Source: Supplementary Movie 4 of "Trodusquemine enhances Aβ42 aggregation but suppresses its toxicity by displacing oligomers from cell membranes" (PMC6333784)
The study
The authors test how trodusquemine, a small molecule first isolated from dogfish shark liver, affects Aβ42 aggregation and toxicity in vitro, in human neuroblastoma cells and in C. elegans that express human Aβ42 in body wall muscle ("AD worms").

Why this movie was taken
It is a control for the drug itself. These are wild-type (N2) worms that do not express Aβ42, kept on plates with 20 µM trodusquemine from the L4 larval stage (24 °C, with FUdR to stop offspring) and filmed at day 5 of adulthood. Its partners are Movie 3 (untreated control worms) and Movies 1 and 2 (AD worms without and with the drug). Worms were washed in M9 buffer onto a 9 cm plate without bacteria and filmed by a wide-field tracking platform. Single greyscale panel, no fluorescent marker; worms appear dark on a pale background. The methods give 20 frames per s for 60 s; this file has 200 frames, so whether it is an excerpt or subsampled is unsure. No clock or scale bar.

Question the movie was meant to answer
How do wild-type worms given trodusquemine move, in body bends, swimming speed and paralysis, for comparison with untreated ones?

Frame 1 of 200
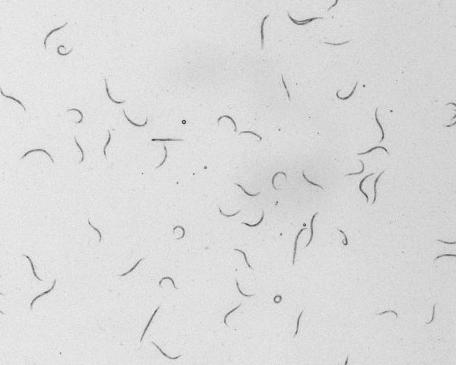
These are day-5 adult wild-type *C. elegans*, each a slender muscular tube driven by 95 body wall muscle cells in dorsal and ventral strips. From other work, cholinergic motor neurons contract one side while GABAergic neurons relax the opposite side, and stretch feedback passes the bend along the body. In liquid this produces swimming, with broad C-shaped bends that alternate side to side, typically one to two cycles per second in healthy young adults.

These worms make no human Aβ42, so trodusquemine has no human Aβ42 to act on here. Any slowing, weaker bending or paralysis relative to untreated worms would point to an effect of the drug itself on nerve, muscle or general health, on top of normal ageing.

Roughly fifty worms lie dispersed across the plate, and most are caught in a curve: many in the C shapes expected of swimming, others in shallow S shapes, a few curled almost into a ring. Their bends point in different directions, so each worm seems to be at its own phase. Such curvature suggests one-sided muscle contraction, but a paralysed worm can also lie bent, and the few nearly straight ones may simply be between bends. Only later frames can show who is moving.

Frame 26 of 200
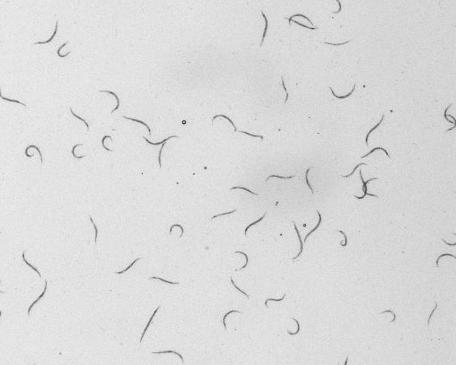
Most of these worms are swimming: their bends flip from one side to the other, so dorsal and ventral muscle are contracting in turn and the motor circuit still switches between them. One worm on the right of the group curves one way, then the opposite way about eight frames later, then back again, a cycle of roughly 15 frames. At 20 frames per s that would be a little over one cycle per second, within the usual range, but the uncertain frame rate makes this tentative. Neighbours bend out of step, and most make little net progress.

A tightly coiled worm in the lower part of the group holds its ring for the first half of the interval, then unwinds into an S, so it was pausing in a coil rather than paralysed.

A nearly straight worm and a shallowly curved one keep their shapes throughout. They may be paralysed, quiescent or dead; this interval is too short to tell. Widespread movement argues against general paralysis from trodusquemine.

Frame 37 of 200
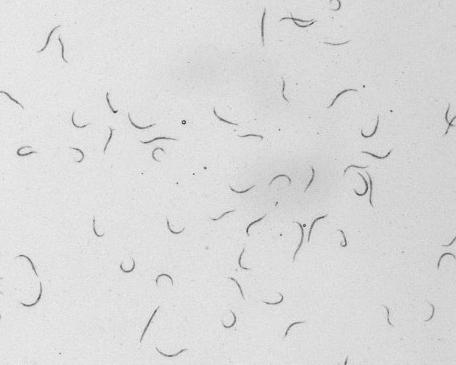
Most worms keep swimming, and the way each bend reverses shows the motor circuit working as a travelling wave rather than a whole-body flip. A worm in the upper right goes from a U through a stretched S to the opposite arch in about seven frames. In the S, one end has already switched muscle side while the other still holds the old bend, as expected if stretch feedback passes the bend from segment to segment. Two central worms take about nine or ten frames from one deepest bend to the other, so their full cycles last roughly 19 frames, slower than the 15 of the worm timed earlier.

Rhythm varies between individuals: an upper-central worm holds its arch for about seven frames, then unbends and curves the other way within four, so it probably dwells between strokes, by a brief pause in motor drive or slower muscle relaxation.

The straight worm and the shallowly curved one are still unchanged, and a hooked worm right of centre also barely moves. Such a minority could reflect ageing, quiescence or the drug; only comparison with untreated worms could separate these.

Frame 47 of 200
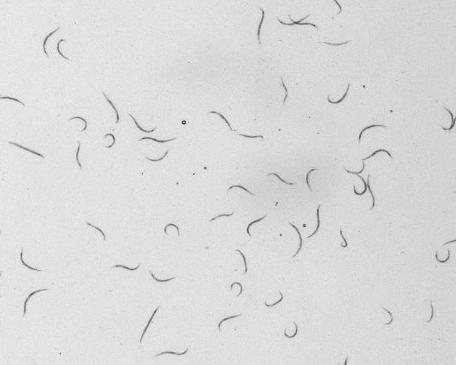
Most worms complete roughly half a swimming stroke, with muscle drive passing from one side of the body to the other. A worm at the left edge shows how far these bends can reach: it opens from a tight loop by frame 39, bends the opposite way by frames 42–45, and is almost straight at frame 47. Such deep flexion suggests strong muscle shortening and an antagonist side that can relax enough to allow it, so contraction is not obviously weakened in this trodusquemine-treated animal.

Stroke timing differs even between neighbours. In the lower left, a U-shaped worm holds its bend until about frame 42, then releases one arm before the other and becomes an S, while the worm beside it has already reversed from arch to bowl. The bend probably passes segment by segment, each animal keeping its own rhythm.

The lower straight worm and the shallowly curved one remain still, and the hooked worm shifts only slightly. The upper straight worm flexes gently into an S, so low-amplitude movement should not be counted as paralysis.

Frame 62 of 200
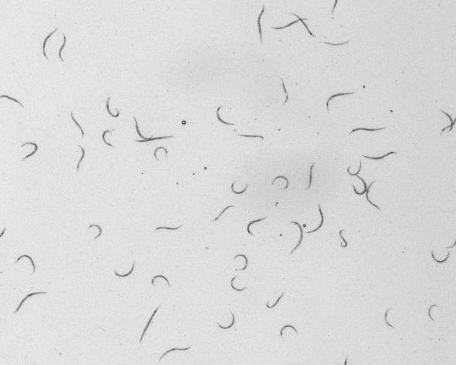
Most worms still alternate dorsal and ventral contraction strongly, and the left-edge worm shows that a bend can start at one end. From nearly straight, it hooks only that end by frame 52, folds into a hairpin by frame 55 and opens into a broader loop by frame 62. The leading end is probably the head, with stretch feedback recruiting the muscle behind it, but the head cannot be identified here.

Stroke rate varies sharply between neighbours. In the upper left, one worm curves to the opposite side by frame 55 and back by frame 62, a cycle of about 15 frames, while the worm beside it holds its C until frame 59 before entering an S. Since they share fluid and treatment, the difference probably lies in each animal's ageing or motor state.

The upper straight worm now makes a clear bend and reverses it, so it is not paralysed. The lower straight worm and the shallowly curved one remain still, and the hooked worm shifts only slightly.

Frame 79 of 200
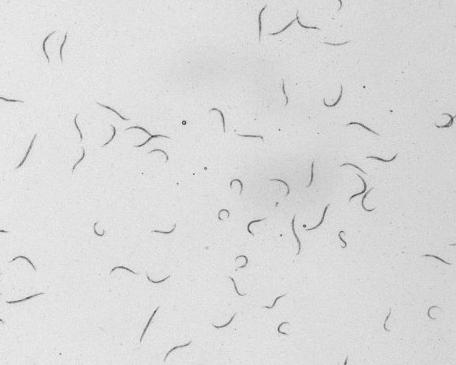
Most worms still alternate dorsal and ventral contraction. A worm just right of centre goes from nearly straight to a bend one way by frame 65, the opposite way by frames 73–76, and is nearly straight again at frame 79. This full cycle takes roughly 17 frames.

Others keep one side contracted for longer. A U-shaped worm in the lower left holds its bend until about frame 73, then passes through an S to the opposite arch by frame 79. The muscle can still reverse quickly, so the delay probably lies in when the circuit switches sides.

A worm just below the centre curls from a loose S into a C by frame 68 and an almost closed ring by about frame 73, which it keeps through frame 79. Curling increases with age in other swimming worms (PMC4102393), so one coil need not reflect trodusquemine, and the earlier coil's release warns against calling it paralysis.

The lower straight worm and the shallowly curved one still do not move; a short straight worm near the middle also barely changes.

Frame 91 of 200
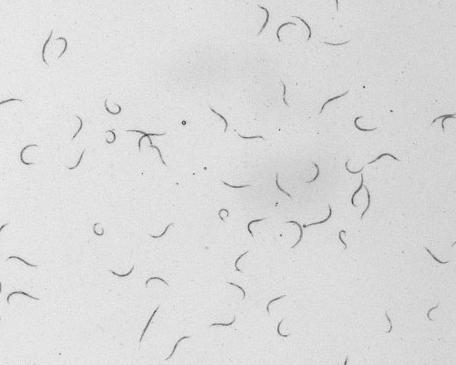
Most worms still swim, with dorsal and ventral muscle taking turns, but the two phases of a stroke can differ in depth within one animal. A worm near the left edge makes a shallow bend at frame 81, straightens, then bends the other way into a deep C by frames 87–91. Probably one side received briefer or weaker drive in that stroke; one cycle cannot show a lasting dorsal–ventral imbalance.

In the lower left, two neighbours reverse over the same frames in opposite senses: both pass through an S at about frame 85, one going from arch to bowl and the other from bowl to arch. With each worm keeping its own rhythm, this may be chance.

A C-shaped worm in the upper left tightens into a near-ring by about frame 83 and holds it. The ring below centre also persists, but another coil opens through an S into a C, so coiling remains reversible in some animals. The lower straight worm and the shallowly curved one still do not move.

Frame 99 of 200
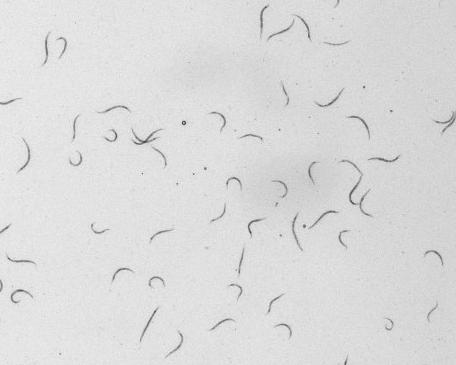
Most worms keep switching muscle drive between sides, and the ring below centre, held since about frame 73, now lets go: it opens into a loose S between frames 92 and 94 and is only gently curved by frame 99. That worm was neither paralysed nor rigid. A long hold ended by rapid release suggests that one-sided drive persisted and then stopped, rather than muscle that could not relax. Another coil, lower left, also opens into a shallow bowl, while a worm at the lower right curls into a small ring.

The lower-left pair fall out of their opposed timing: one passes through an S at frame 94 to an arch, while its neighbour stays arched and tightens. This supports chance rather than coupling.

The left-edge worm leaves its deep C through an S and again makes a shallower bend on the other side, about 17 frames after the last. This hints at a repeated side bias, though the stroke may not have peaked.

The small hooked worm right of centre opens from a tight S-shaped hook into a C by frame 98, so it is slow but not paralysed. A larger hooked worm just below and right of centre barely changes, and the lower straight and shallowly curved worms remain still.

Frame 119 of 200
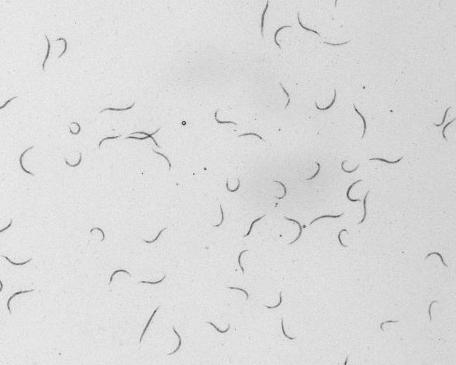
Most worms keep alternating sides, and a hooked worm just below and right of centre now shows a slow motor response. It holds its hook through frame 106, then opens into a shallow S by frames 116–119, so it is weakly mobile rather than paralysed. The smaller hooked worm to its right relaxes to a shallow curve by about frame 106 and is a C again by frame 114, also slowly. In both, motor drive still changes, but with little vigour.

The left-edge worm again bends deeply one way at frame 106, only shallowly the other way by frame 112, then deeply back by frame 119. Repetition strengthens the case for a side bias in this animal, from unequal motor drive or muscle strength. Its rhythm is still brisk, at about 13 frames per cycle.

A central worm flips from arch to bowl by frame 106, then deepens into a U and keeps it through frame 119, so switching can be quick while one-sided contraction persists.

The lower-right ring uncoils after frame 106, while an upper-left worm curls into a ring by frame 116. Coiling is therefore an intermittent posture in several animals. The lower straight worm and the shallowly curved one remain still.

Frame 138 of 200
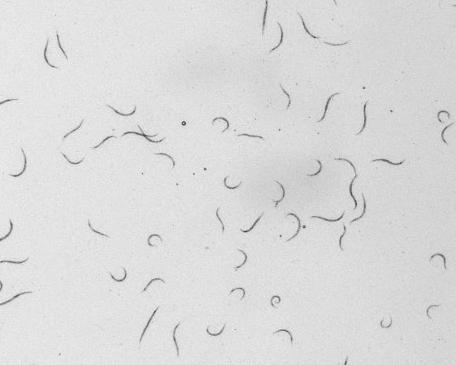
The motor circuit keeps alternating sides in most worms, and the left-edge worm now weakens my case for a side bias. It bends the usually shallow way by frame 125, back by frame 132, then makes a clear C the shallow way at frame 138. The imbalance therefore varies from stroke to stroke, which fits fluctuating motor drive better than permanently weaker muscle on one side. Its cycle stays near 13 frames.

Other worms hold one side contracted between fast reversals. A lower-left worm keeps its hook through frame 132, then opens and curves shallowly the other way by frame 138. Two neighbours below it again reverse in opposite senses by frame 125, then hold their new bends for different times, so coupling still looks unlikely.

Coils keep forming and releasing: the upper-left ring opens by frame 122, while a worm below centre passes from a bowl through an S into a tight coil by frame 138. The lower straight and shallowly curved worms remain still.

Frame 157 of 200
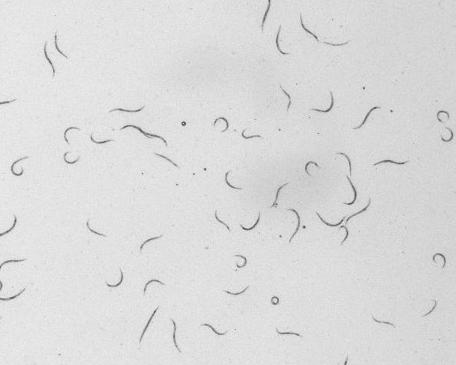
The motor circuit can shift from brisk alternation to sustained one-sided drive within one animal. The left-edge worm, which had been cycling about every 13 frames, reverses its C by frame 144 but then does not switch back: it holds that side contracted and curls progressively tighter at one end through frame 157. Rhythm differences between worms therefore need not mark fixed differences in ageing; a changing motor state fits better.

The opposite shift also occurs. A near-ring in the lower left stays curled through frame 141, unwinds through an S at frame 147, bends the other way by frame 151 and reverses again by frame 157, so coiling did not exhaust its muscle. Two worms below it each switch sides twice in opposite senses, but slowly, at a pace nearer 26–28 frames per cycle; similar rates could keep them out of step without coupling.

The worm below centre closes into a ring by frame 141 and holds it. The lower straight and shallowly curved worms remain still.

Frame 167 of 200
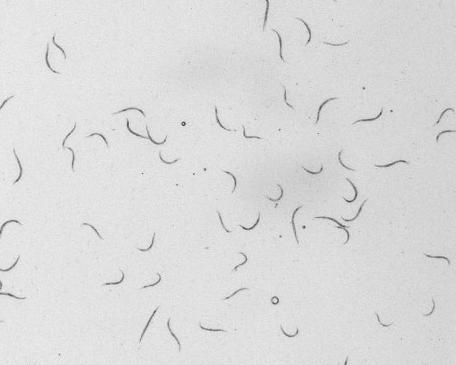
The motor circuit now ends several long one-sided holds. The left-edge worm loosens its curl from about frame 160, opens to a C by frame 162, passes through an S at frame 164 and is bent the opposite way by frame 167, so its sustained contraction was a pause in alternation and its muscle can still relax and reverse within about seven frames. A worm below centre that had curled into a loop begins opening at about frame 165 and is a loose S by frame 167, and a near-ring at the lower right becomes nearly straight over the same few frames. These worms are far apart, so the similar timing is probably chance.

Holding continues elsewhere. The tight ring lower down, closed since about frame 141, stays shut throughout. A U-shaped worm just below centre hardly changes while its neighbours reverse; this is the slow worm that unbent its hook by frame 119 and has since curved to the other side, so it is moving weakly rather than immobile.

The hooked worm near the centre sharpens its bend slightly, consistent with weak movement. The lower straight and shallowly curved worms remain still, still a small minority among active drug-treated animals.

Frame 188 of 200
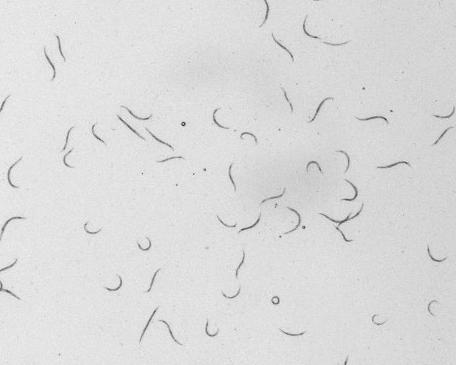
Most worms complete about one swimming cycle, and the worm near the left edge shows that its motor circuit regains its rhythm after the long hold. It bends deeply one way at frame 174, the other way at frame 181, and back by frame 188. That cycle of roughly 14 frames nearly matches its earlier 13, arguing against lasting fatigue or damage.

The slow U-shaped worm just below centre unbends gradually from about frame 170 and is a shallow S by frame 188. Neighbours complete a whole cycle in the time it takes to relax one bend, so its muscle still works but its drive changes unusually slowly; this would be easy to score as paralysis in a shorter look.

Curling has different lengths in different worms: a lower-left worm forms a ring by about frame 174, holds it through 181, then opens through a C into an S by frame 188, while its neighbour reverses to an arch and back again. The tight ring below centre stays closed throughout.

The small hooked worm right of centre straightens by about frame 170, then mainly bends and straightens one end, a slow and limited movement. The lower straight and shallowly curved worms remain still.

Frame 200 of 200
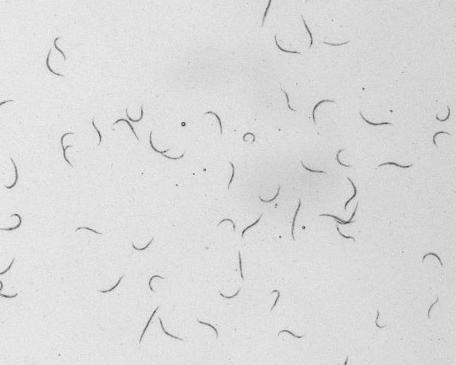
The motor circuit ends the movie still alternating sides in most worms. Two lower-left neighbours each go from a curled bowl at frame 188 to an arch at 194 and back toward a bowl by 200, the faster of them needing a little over 12 frames for the cycle. They move in step here, whereas earlier neighbours opposed each other; chance overlap of similar rhythms remains the simplest reading. The worm beside them that had just left a ring does something else: it passes from an S to a C on the opposite side by about frame 194 and holds it to frame 200, so one long one-sided hold is followed by another rather than by brisk swimming.

Other worms release held bends: a small hooked worm in the lower left keeps its U through frame 194, then becomes an S by 198, and a closed ring below centre, shut since about frame 141, holds until about 195 before opening. A worm just above centre slowly curls almost into a ring, showing weak but real movement.

The lower straight and shallowly curved worms never visibly moved. Widespread alternation argues against general paralysis by trodusquemine, but subtler changes in rate or bend depth need the untreated worms.

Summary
These wild-type worms swim as motor neurons alternately contract dorsal and ventral body wall muscle. In other work, inhibition relaxes the opposite side and stretch feedback helps pass the bend along the body (PMC8560089). Here, many reversals pass through an S, supporting a travelling bend. Of roughly fifty worms, nearly all alternate sides during frames 1–200. The typical worm takes about 20 frames per cycle (middle half 17.5–24), the briskest about 13 and the slowest more than 50. At an assumed 20 frames per s, that is about one cycle per second over 10 s.

Individuals kept their own rhythms, and some paused in a bend or coil. One worm below centre stayed nearly ring-shaped from about frame 73 to 91; another, lower down, was coiled at the start and again from about 141 to 195. The left-edge worm cycled about every 13 frames until frame 138, held a tightening curl until about 160, and regained a 14-frame cycle by 188. A few worms moved weakly, one so slowly that a single cycle of bends filled most of the movie. The lower straight worm and the shallowly curved upper-right worm never visibly moved.

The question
The movie answers this well for general paralysis. Most trodusquemine-treated wild-type worms bend deeply and rhythmically throughout, while two fully visible worms stay still, and a third, mostly outside the lower edge, may also. Scored the same way, untreated Movie 3 also has two still worms and a typical cycle of about 25 frames, with similar or slightly shallower bends. The untreated AD worms of Movie 1 contain many still animals, so this scoring would have shown a paralysed population. The treated plate is therefore not slower than its control and may be slightly faster, but each condition is one plate and I assume equal frame rates. Swimming gains little ground: the typical worm ends less than half a body length from where it began, close to Movie 3. Ten seconds or so without prodding cannot separate paralysis from quiescence or death.

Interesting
First, coils and deep bends are held, then released quickly (frames 73–95, 144–167 and 141–200). This could reflect persistent one-sided motor drive rather than failed muscle relaxation. Holding and release are clear; the cause is a guess. Curling rises with age in other work (PMC4102393). Calcium imaging of motor neurons and muscle, with untreated and younger worms, could test it.

Second, the left-edge worm shifts from rhythm to a hold and back (frames 138–188), and its side bias varies between strokes. Rhythm may depend on changing motor state more than fixed ageing. I am confident of the switch, though it is one animal. Tracking individuals for minutes would show how often each state occurs.

Third, weak movers lie among vigorous swimmers. A worm just below and right of centre goes from a U to the opposite hook, deepest near frame 70, and back to a U near 155, so a short look would call it paralysed. The two motionless worms could be unusually aged, dead, or sensitive to the drug, though untreated worms include as many. Touch tests, pharyngeal pumping and viability staining, across doses and with untreated siblings, would distinguish these.

